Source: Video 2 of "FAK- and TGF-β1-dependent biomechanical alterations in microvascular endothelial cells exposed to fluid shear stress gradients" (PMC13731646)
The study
The authors grow human microvascular endothelial cells as confluent monolayers and use an impinging flow device, a jet of medium from an orifice 1 mm above the glass, to expose them to shear stress that varies with distance from the jet centre. They then study cell movement, forces and signalling.

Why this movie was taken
It is part of the basic description of cell movement. Title cards introduce two untreated cell lines: first HMEC-1 (dermal), then hCMEC/D3 (brain). Top row: static control; bottom row: flow at 3 mL/min. Left: phase contrast with clock. Middle: migration speed map, black (0) to yellow (24 µm/h). Right: displacement vectors between consecutive frames, drawn 15 times longer. No fluorescent marker. One quarter of the field is shown; in flow panels the jet centre is at the upper left corner, flow runs radially outward, and arcs are 185 µm apart. One image every 10 min for 20 h. Scale bar 300 µm.

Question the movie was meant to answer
Does this flow affect how cells in a monolayer move, in speed or pattern, and how does that compare over time with static cells?

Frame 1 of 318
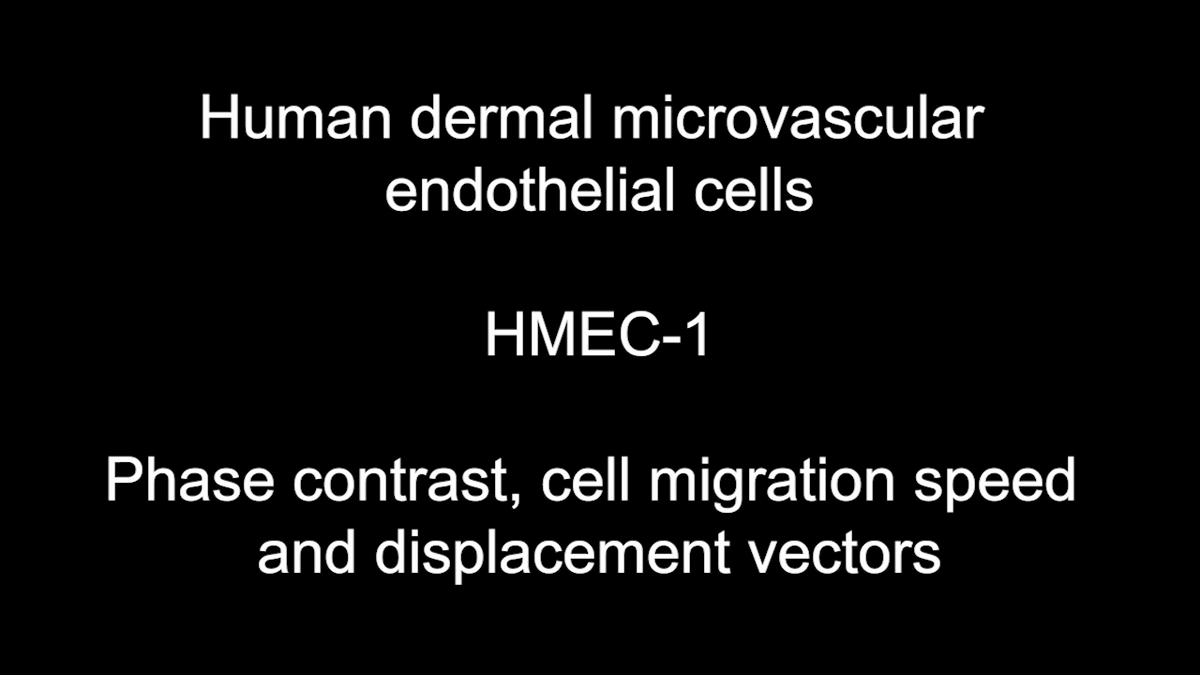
The system is a confluent sheet of HMEC-1, an immortalised human dermal microvascular endothelial line, standing in for the lining of small skin vessels. In such sheets, each cell grips the substrate through integrin adhesions, pushes forward with actin-driven protrusions, pulls with actomyosin, and is tied to its neighbours by VE-cadherin junctions. Because those junctions pass force along, confluent cells are not frozen: they usually jostle and drift in groups, so the static culture gives the baseline motility against which flow must be judged.

Endothelial cells also sense the drag of moving fluid. Work in other endothelia implicates the glycocalyx, Piezo1 and the PECAM-1/VE-cadherin/VEGFR complex, which signal to Rho GTPases and the cytoskeleton. Under an impinging jet, shear should be near zero at the stagnation point, rise steeply to a ring-shaped peak, then fall off outward, so cells at different radii meet different shear and different gradients. The experiment asks whether this changes their speed, or biases their direction with or against the radial flow, over 20 hours.

The frame is only a title card naming the dermal line, with no cells shown, so the monolayer's starting state, confluence and motility cannot yet be judged.

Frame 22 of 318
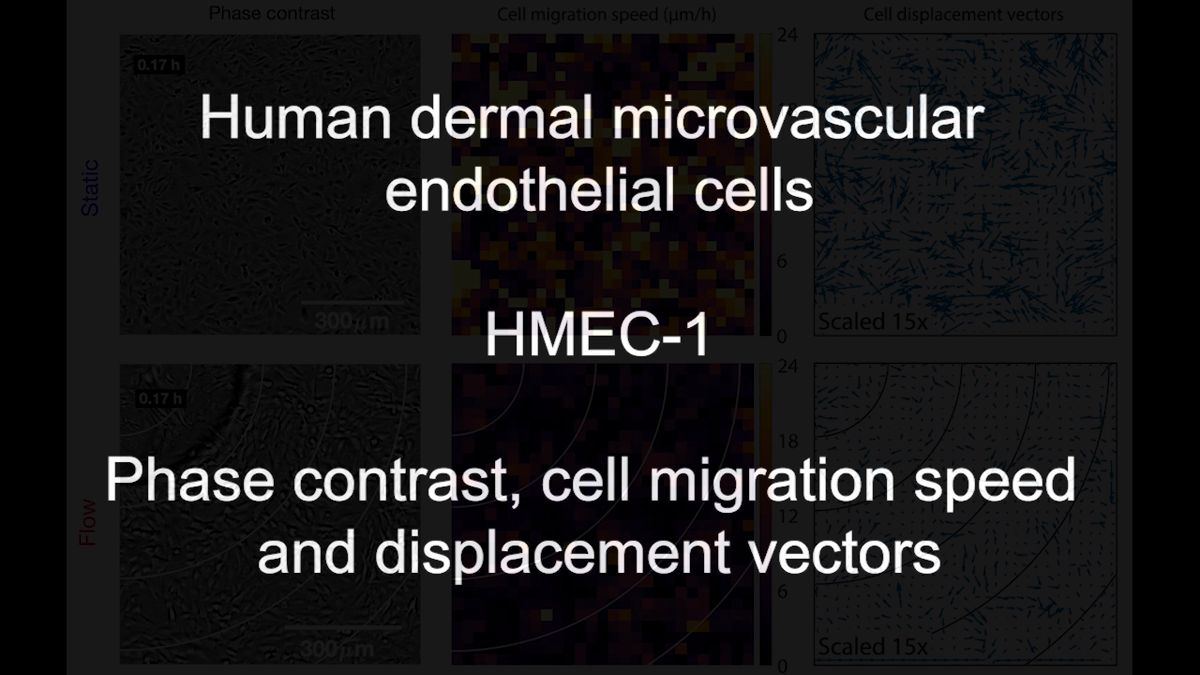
In the first 10 minutes (clock 0.17 h), the static HMEC-1 sheet is already the more motile one: many patches move at mid-to-high speeds, some near the 24 µm/h limit, while most of the flow-exposed sheet is slow. Both rows are equally dimmed by the title fade, so the contrast between them holds. The static cells' displacements point in many directions, with small groups moving together, which fits local coupling through junctions without a shared direction. Under flow the displacements are short, with no clear outward or inward bias yet.

Flow onset could be suppressing movement within minutes, perhaps through rapid calcium or Rho signalling that raises contractility and strengthens adhesion. But one interval cannot exclude differences in starting density, handling or temperature, or residual stage drift in the static culture. Both sheets appear confluent; the dark arc near the jet centre is probably the orifice edge, not a gap between cells.

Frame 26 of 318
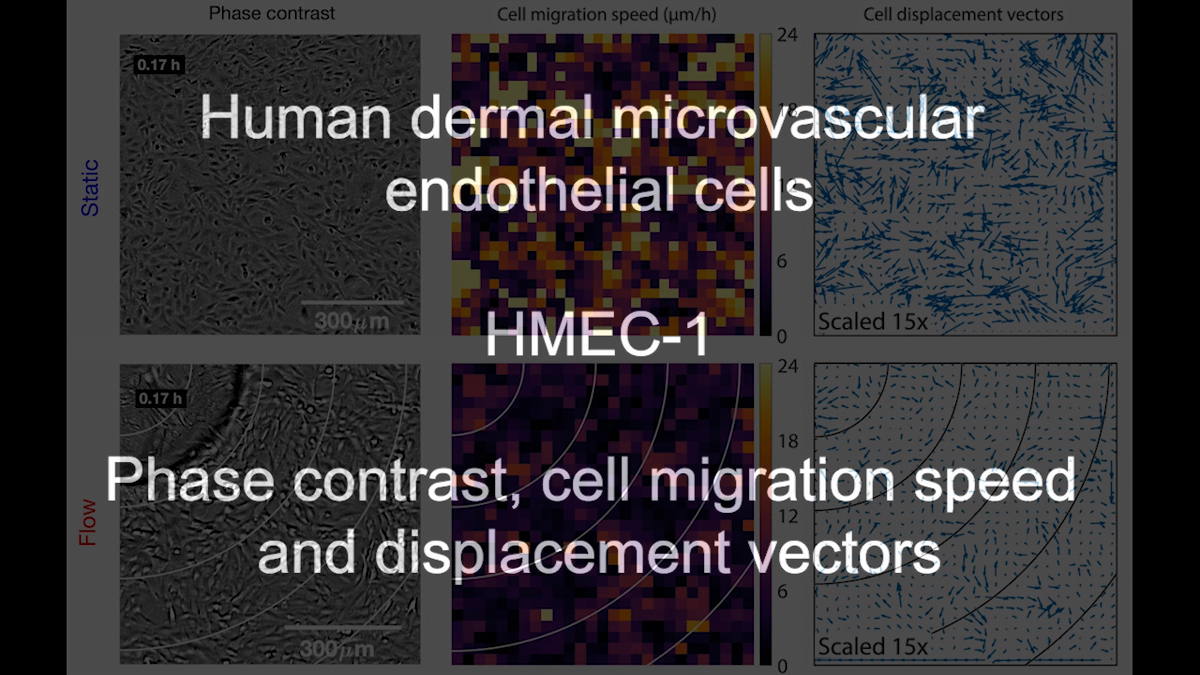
The monolayers have not advanced: the clock still reads 0.17 h, and only the title fade is lifting, so this is the same 10-minute interval seen more clearly. The difference between the sheets stands. Static HMEC-1 cells have many fast patches, often at the 24 µm/h ceiling and bordering slow ones, while most cells under flow stay in the lower part of the scale, with only scattered faster spots and no ring of altered speed following the arcs.

That ceiling equals just 4 µm in 10 minutes, a fraction of a cell length, so one interval probably mixes true migration with protrusion, retraction and shape change. The static cells' mosaic therefore need not mean that they will travel far. Whether the quieter flow-exposed sheet reflects an early response to shear or a different starting state still depends on how the contrast holds over the coming hours.

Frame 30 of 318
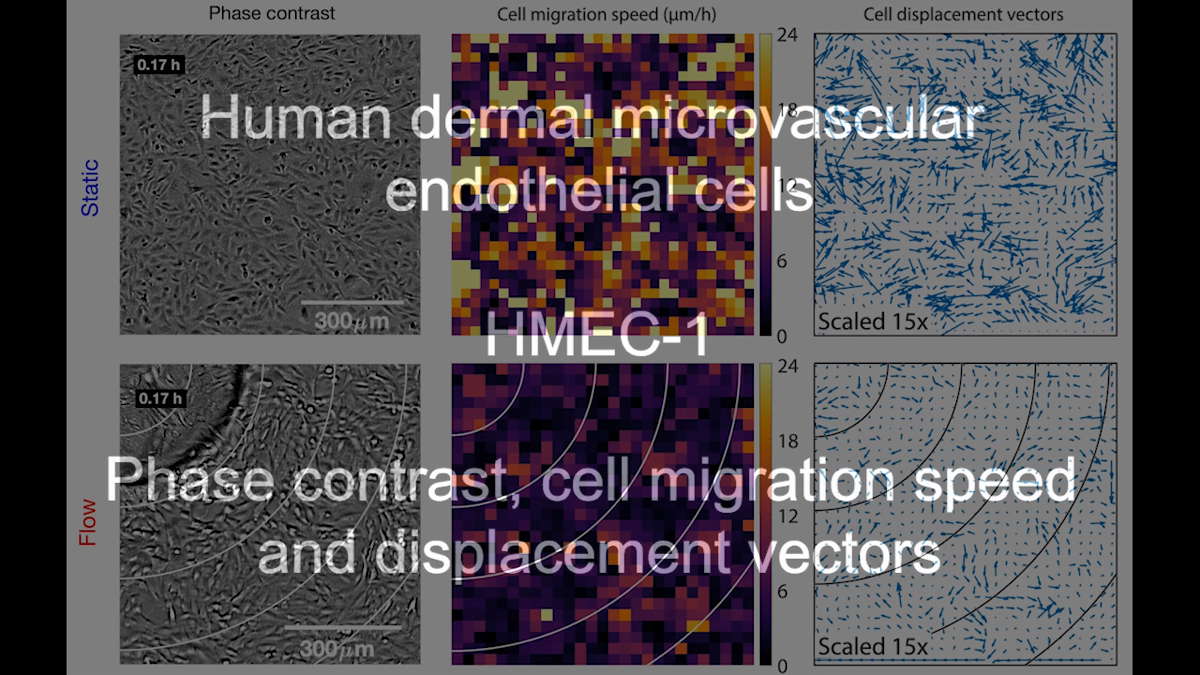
The monolayers have not moved on: the clock still reads 0.17 h, so this remains the first 10-minute interval and adds no evidence about how the flow response develops. The static HMEC-1 sheet is still the more motile of the two.

With the title fading, cell shape is easier to read. Many cells in both sheets are elongated, but neighbouring groups point different ways, and those under flow show no overall alignment along or across the radial stream. That is expected this early: in other endothelia, shear-driven alignment takes hours because cells must rebuild stress fibres, adhesions and junctions. A few patches beside the jet centre, where shear should be lowest, move slightly faster than their surroundings, but similar patches lie farther out, so this is not yet a position-dependent response. The two phase panels differ slightly in magnification, so larger-looking cells under flow need not mean lower density.

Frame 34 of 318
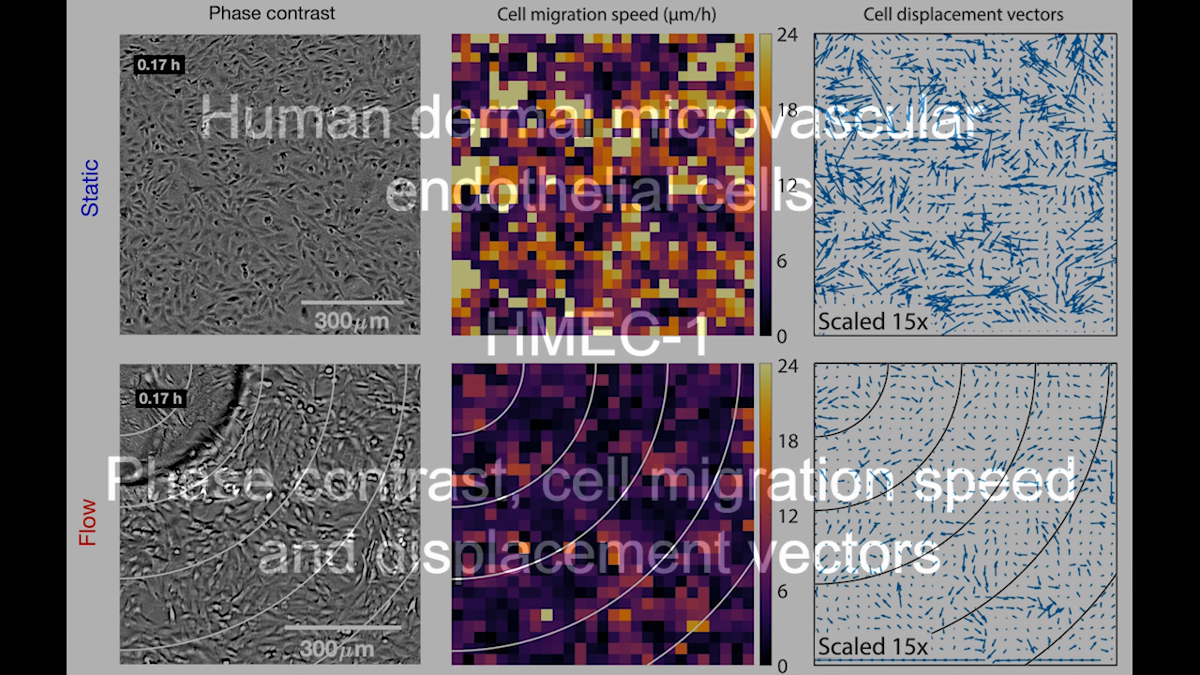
The monolayers have not advanced: the clock still reads 0.17 h and the speed and displacement maps are the same, so this is still the first 10-minute interval, with static HMEC-1 cells apparently faster than those under flow.

One earlier caution can be narrowed. Stage drift would carry every static cell the same way, but their long displacements differ in direction between neighbouring groups, so uniform drift cannot explain most of their excess speed. Local pushing and pulling between junction-coupled cells remains a plausible source. Some of it may instead be tracking error, because the static cells have weaker phase contrast and several single map squares at the speed ceiling sit beside nearly still ones, a sharper change than tightly coupled neighbours would usually show. Groups of adjacent fast squares are more convincing as real movement. If they reflect persistent migration, similar coherent patches should last or travel over later intervals.

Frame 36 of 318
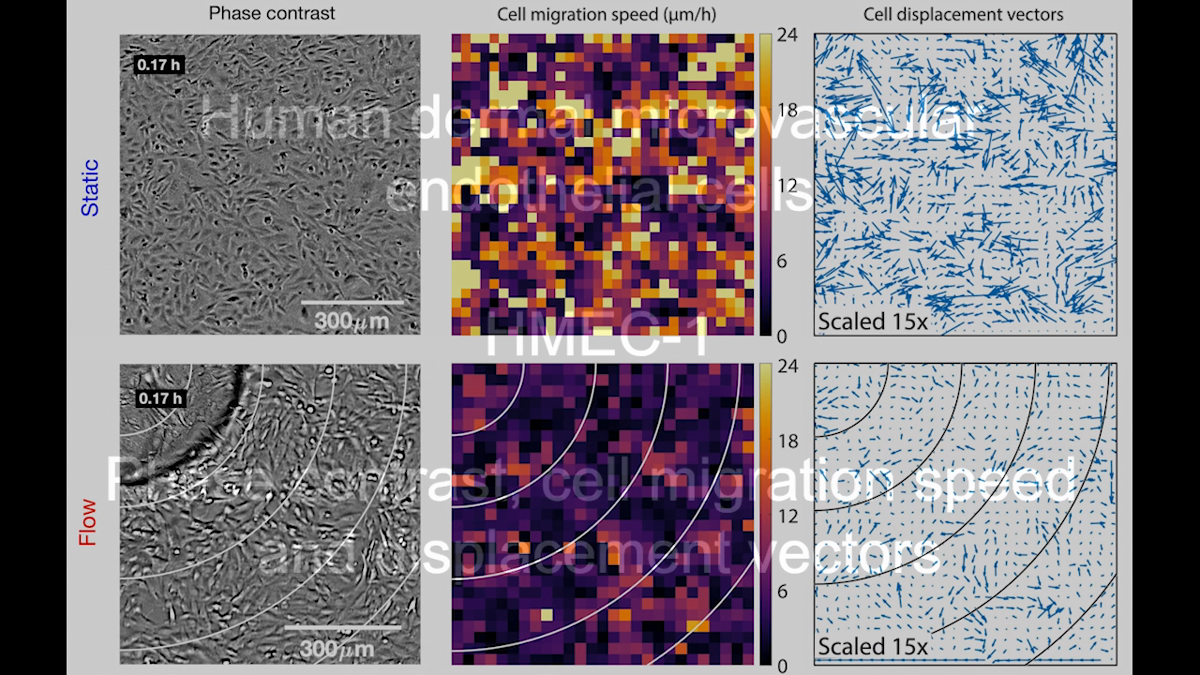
Neither HMEC-1 sheet has advanced: the clock still reads 0.17 h and the cells, speed maps and displacements are unchanged as the title fades. This is still the first 10-minute interval, so the faster movement of the static cells gains no new support, and nothing can yet be said about whether the flow-exposed cells are adapting.

One detail matters for reading direction under flow. The long displacements lying end to end along the lower border of the flow field are probably an edge-tracking error, because cells just inside that border make only short, variably directed movements. They should not be taken as a stream of endothelial cells migrating together.

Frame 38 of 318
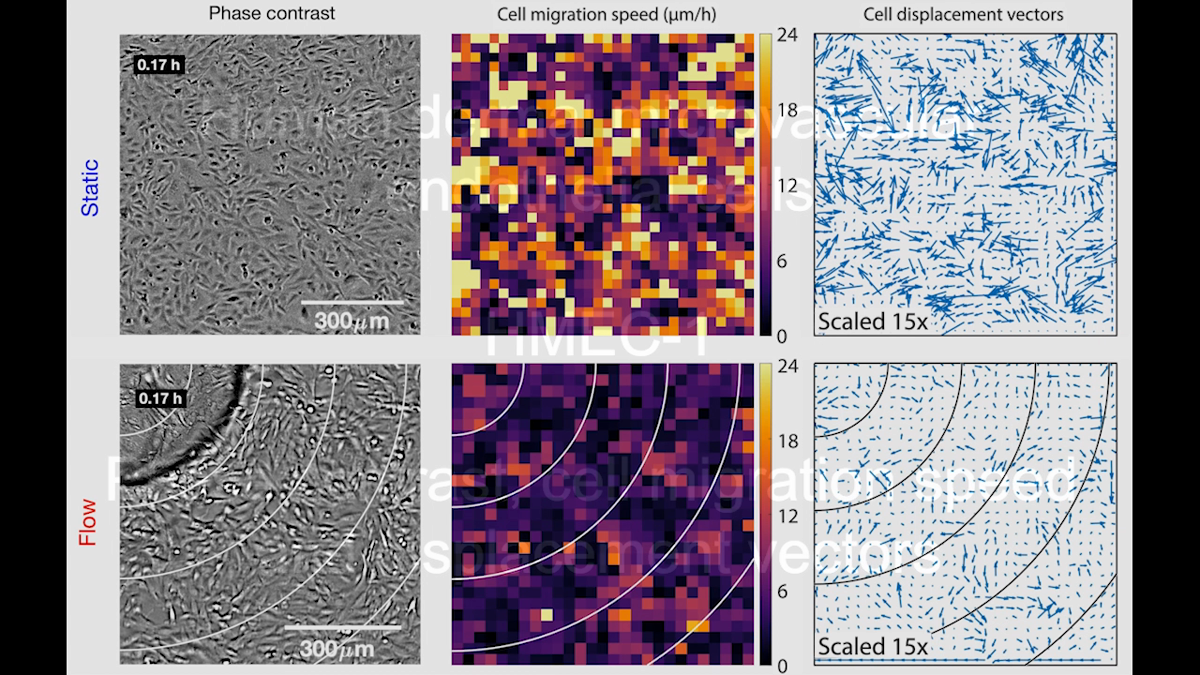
The HMEC-1 sheets have not changed: the clock still reads 0.17 h, and the same cells, speed patches and displacements persist while the title fades. The apparent brightening comes from that fade, not from cells speeding up. We are still looking at a single 10-minute interval, in which static cells register faster movement than cells under flow, and the flow-exposed sheet shows no speed pattern following distance from the jet centre.

What the cells do next will separate the explanations. If shear is restraining them, probably through stronger adhesion or raised contractility, the flow-exposed sheet should stay slower, or recover gradually as the cells adapt. If the static cells' high speeds come from a passing disturbance such as handling or warming, or from tracking error in that first pair of images, they should drop within the next few intervals.

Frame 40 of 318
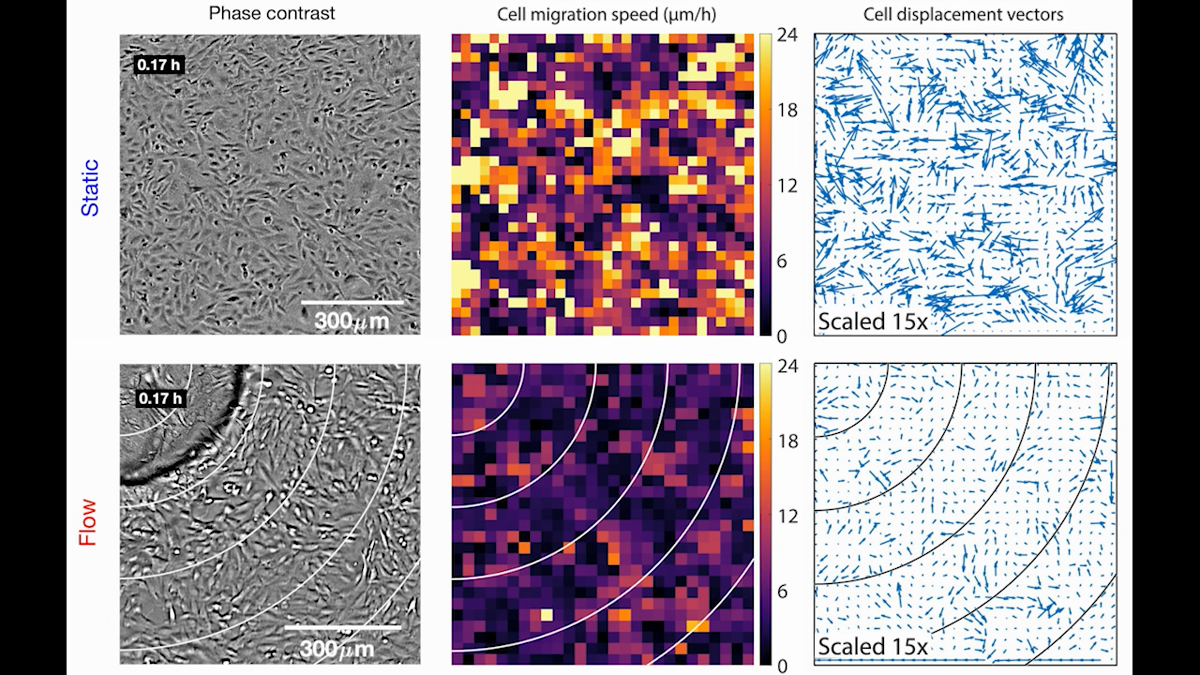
Neither HMEC-1 sheet has advanced: the clock still reads 0.17 h, and the cells, speed patches and displacements are the same now that the title has cleared. This unobstructed view is therefore the baseline for everything that follows. Static cells form a mosaic of fast groups, many at the 24 µm/h ceiling, beside slow ones. Cells under flow mostly register below about 10 µm/h, with scattered faster patches both near the jet centre and farther out.

The flow-exposed cells show neither a shared radial direction nor a ring of altered speed. If shear is already restraining them, the effect looks sheet-wide rather than tuned to local shear, but a different starting state or poorer tracking of the low-contrast static cells would look the same. The next 10-minute intervals are needed to tell these apart.

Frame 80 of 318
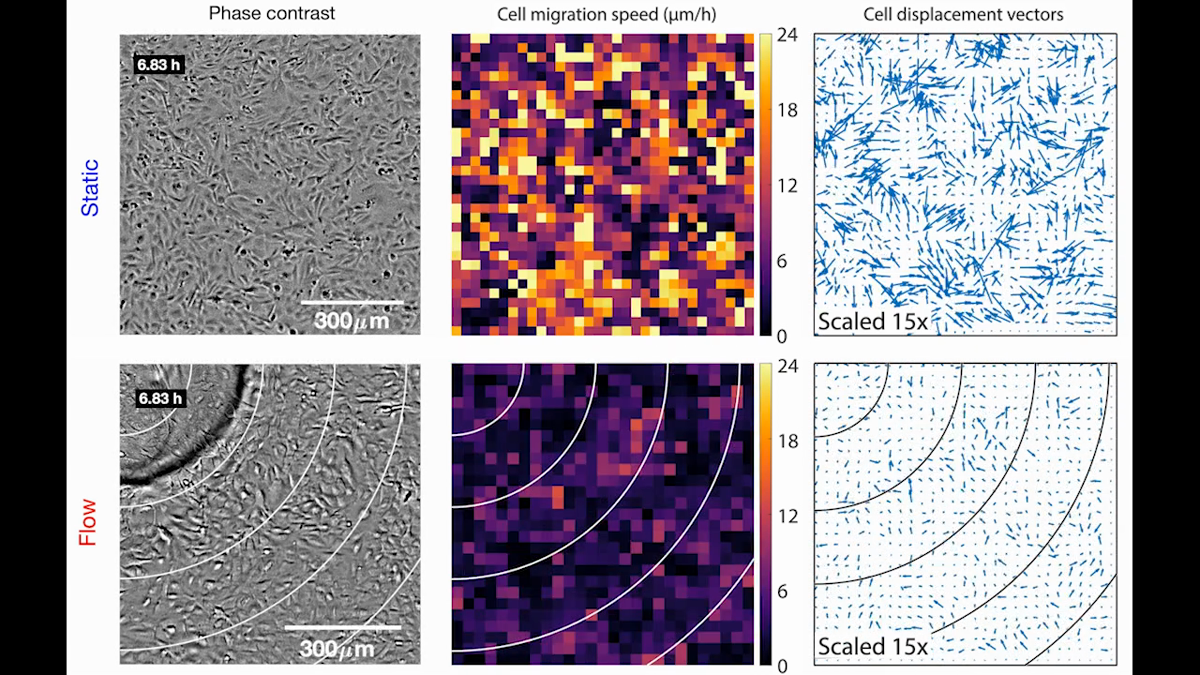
Over nearly seven hours, the flow-exposed HMEC-1 cells stay slower than the static ones, and their further quietening comes as a sudden step rather than a gradual decline. They average about 5 to 6 µm/h, with scattered faster patches, until 5.2 h, then fall to about 3.5 µm/h by 5.7 h and remain near there. The static cells show no matching step: they average 11 to 12.5 µm/h for five hours and still about 10 at 6.8 h, with many patches at the speed ceiling. A brief handling or warming disturbance therefore no longer explains their movement.

The step needs caution, because between 5.17 and 5.33 h most of the flow-exposed sheet shifts together by several micrometres, far faster than these cells crawl, and image-to-image agreement improves afterwards. A change in focus, stage position or flow could have steadied the images, so the fall may be partly instrumental. Crowding or slowly maturing junctions would not act within half an hour; a rapid rise in adhesion or contractility could, but that is a guess.

The static fast patches keep re-forming in different places and directions, which suggests shifting local pushing and pulling rather than long-lived migrating streams. Under flow, the slowing spans all radii equally, with no consistent radial direction or clear alignment, so it does not visibly follow local shear.

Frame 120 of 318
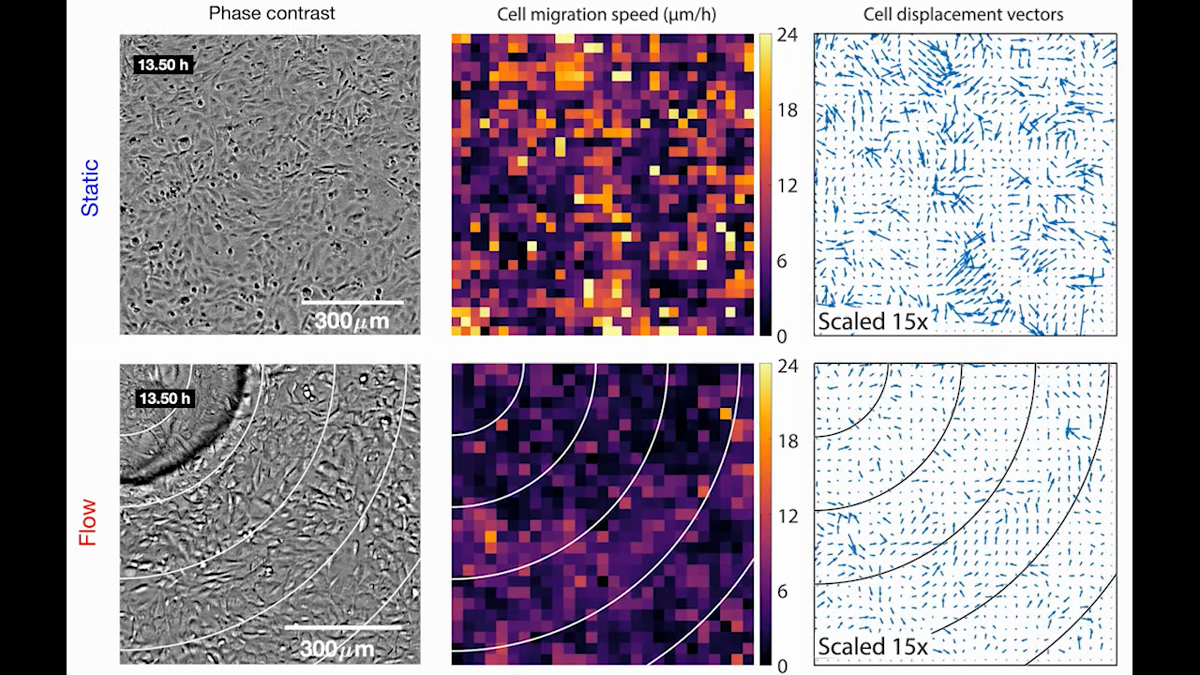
Between 6.8 and 13.5 h, the static HMEC-1 cells gradually slow, while those under flow remain in the quiet state they had already reached. Static patches at the speed ceiling are common until about 9 h, then become sparser, and by 13.5 h much of that sheet sits in the lower half of the scale. Local groups still move together briefly, in changing directions.

Because static cells slow without shear, time in culture probably contributes, through crowding, maturing junctions or depleted medium. Such a slow process does not fit the flow-exposed cells' abrupt fall just after 5 h, so the two sheets probably quieten for different reasons. Those under flow still remain clearly slower, mostly below about 8 µm/h with brief faster spots. A constant tracking error cannot explain the static decline, though it may still inflate the gap.

Under flow, neither a stable speed ring nor persistent radial migration emerges, and cell groups remain variably oriented. Restraint without directional guidance fits best so far.

